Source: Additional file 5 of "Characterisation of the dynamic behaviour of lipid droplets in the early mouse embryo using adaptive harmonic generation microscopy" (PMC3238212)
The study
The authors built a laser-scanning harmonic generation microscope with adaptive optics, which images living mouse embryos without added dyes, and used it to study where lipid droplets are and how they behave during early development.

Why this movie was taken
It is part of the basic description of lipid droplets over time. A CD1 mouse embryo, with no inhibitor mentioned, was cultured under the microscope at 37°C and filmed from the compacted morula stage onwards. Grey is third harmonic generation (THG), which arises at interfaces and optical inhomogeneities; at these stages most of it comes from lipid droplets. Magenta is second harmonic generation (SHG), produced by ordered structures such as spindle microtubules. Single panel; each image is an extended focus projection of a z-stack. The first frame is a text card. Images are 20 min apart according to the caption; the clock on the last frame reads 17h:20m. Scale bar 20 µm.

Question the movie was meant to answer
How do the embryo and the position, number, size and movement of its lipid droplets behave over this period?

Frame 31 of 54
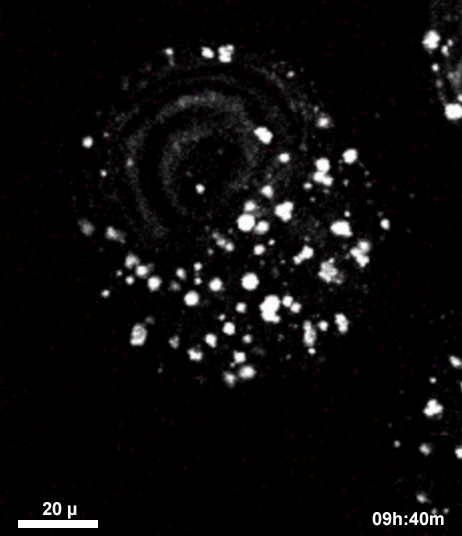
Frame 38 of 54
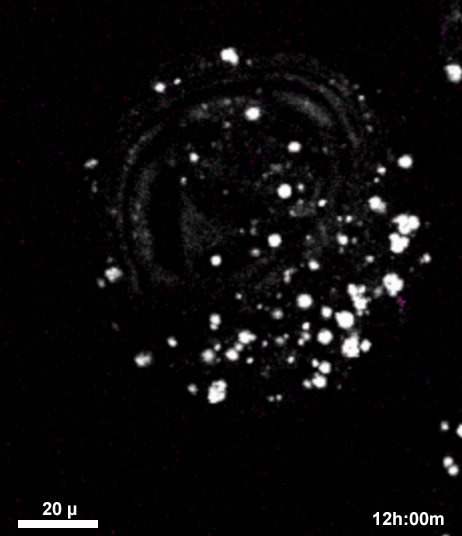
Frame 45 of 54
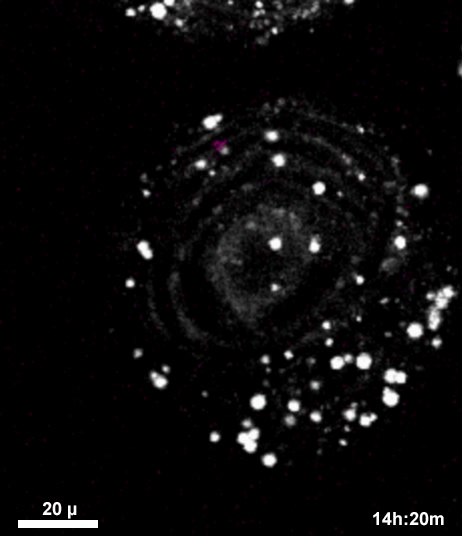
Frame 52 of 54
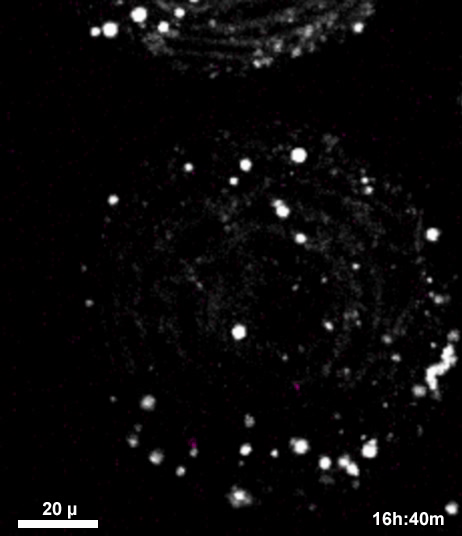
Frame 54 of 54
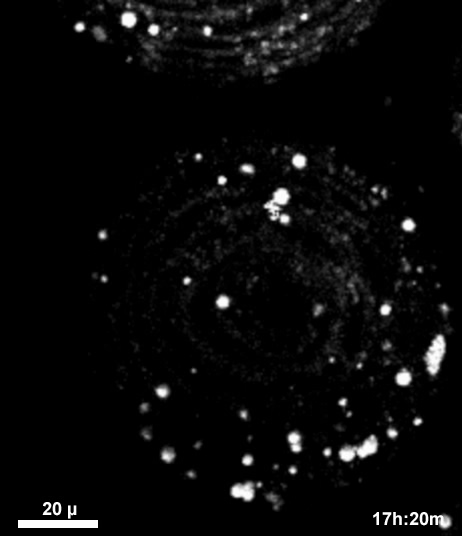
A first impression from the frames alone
Bright droplet bodies seem to recover when the blastocyst shrinks and thin again as it refills. At 13h00, the step in which cavity and outline shrink, the crescent shows more and larger bright bodies than at 12h40. It thins again as the cavity re-expands by 14h40-15h00. Lipid cannot plausibly be made and destroyed this fast, so visible number and apparent size probably depend partly on cell thickness, crowding and depth. The shrinkage thus acts as a natural control on the claim of 'fewer and larger': part of the late decline may be geometric and reversible.

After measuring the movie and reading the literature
Fat droplets look brighter in one contraction frame
In the single cavity contraction filmed in one mouse embryo, the imaged fat droplets looked brighter and covered more area for one frame only, and the later thinning went past the starting level, so this event cannot show that the decline of droplets is geometric and reversible.

The test that would decide this, droplet counts and volumes in 3D through the contraction, cannot be run, because only a projection and one section are supplied. There is one contraction in one embryo.

That contraction is real. From 12h40 to 13h00 the cavity in the section movie loses 29% of its area and the outline 8%; it is refilled by about 14h20. Such contractions are known in blastocysts.

At 13h00 the droplets of the whole embryo cover 17% more bright area, and 20 min later they are back within 3%. Number depends on the threshold: very bright peaks go 63, 75, 62, peaks at a middle threshold 88, 88, 87, and at a low one 112, 100, 105. So the first reader saw something: droplets looked brighter for one frame. Whether this exceeds noise depends on the comparison. It is the second largest of 25 steps, with z from 1.6 to 2.8, and above all steps in frames without a cavity. Its saturated area is nearly matched at frame 32, without a contraction.

The thinning that follows does not simply track refill. Bright area falls back while the cavity is still small, and then passes below its start: at equal cavity area, frame 45 carries about 80% of the area of frames 38 and 39. Position jumps, droplets at the right edge and a duplicated frame make this interval a poor natural control.

Is droplet area coupled to the cavity? Step changes anticorrelate (r -0.60, p 0.005, n=25), also without the contraction step, but not significantly without steps 41, 52 and 53, and not for peak count. A joint fit does not separate cavity from time. Coupling (0.35), chance sampling (0.40) and a gain or focus change (0.20) all remain open; a 20% change of brightness would be enough. All three are measurement effects. The mechanism is inferred, not seen. My matched-droplet test failed on a visible change and is withdrawn.

The paper does not mention the contraction, yet uses the 13h00 frame as one of five time points in Figure 4A,B. Its claim of fewer and larger droplets also rests on other embryos, and a later study agrees. What remains is a caution: one frame of a projection should not be read as an amount of lipid.

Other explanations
1) Gain, illumination or focus change at frame 41: 0.20. For: scaling frame 41 by 0.8 gives 6361 px, near the 6271 of frame 40, so a brightening of about 20% would be enough. Against, weakly: mean faint signal in the projection falls (22.6 -> 21.5), but that band is clipped and insensitive; the neighbouring embryos move out of view at 42 and give no test. 
2) The first reader's full reading (visible number and size recover with shrinkage and thin again through refill): 0.05. For: more very bright peaks at 41 (63 -> 75). Against: no rise in total peaks, early return at 42, overshoot below baseline. 
3) True change of lipid within 20-40 min: under 0.02; implausible from established knowledge, not measured. 
4) For the later thinning only: development, position jumps, contact with the right edge, photodamage. Development is supported by other embryos in the paper; the shares cannot be separated.

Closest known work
Nearest: PMC3238212 (source, opened): same embryo, fewer and larger droplets; contraction not treated. 
PMC9256688 (opened, passages): fewer and larger droplets from morula to blastocyst in other mouse embryos, with fusion; supports the biological trend; no contraction in the passages read. 
PMC4920167 (opened, passages): CARS droplet counts in 3D with 0.5 um steps; no contraction in the passages read. 
PMC6993169 (opened, passages): human blastocyst collapse and contraction, citing mouse work by Niimura; no droplet measurement in the passages read. 
PMC12043133 (opened, passages): mouse blastocyst collapse in area traces; no droplet measurement in the passages read. 
What is left as new: only a tentative link of projected droplet area to cavity size in one embryo. Searches returned no paper on droplets through a contraction.

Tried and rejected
Matched-droplet flux (median 0.98 at 40->41, n=26) is withdrawn as evidence: at 52->53 it gives 0.93 although area rises 44%, so it misses a change that can be seen. 'No change in number' is narrowed: true at threshold 70, not at 140. 'About 3 SD' is replaced by z from 1.6 to 2.8. Crescent masks move with the cavity, so a fixed circle was used for whole-embryo values. S12, a single section, is too noisy (step SD 0.26) as a standard. Ring spacing hints at planes several um apart if the cavity is a sphere, which is more than the typical 1-3 um in Methods; it is not used as a proven z step. Quadratic-trend residuals depend on the fit and are not used.

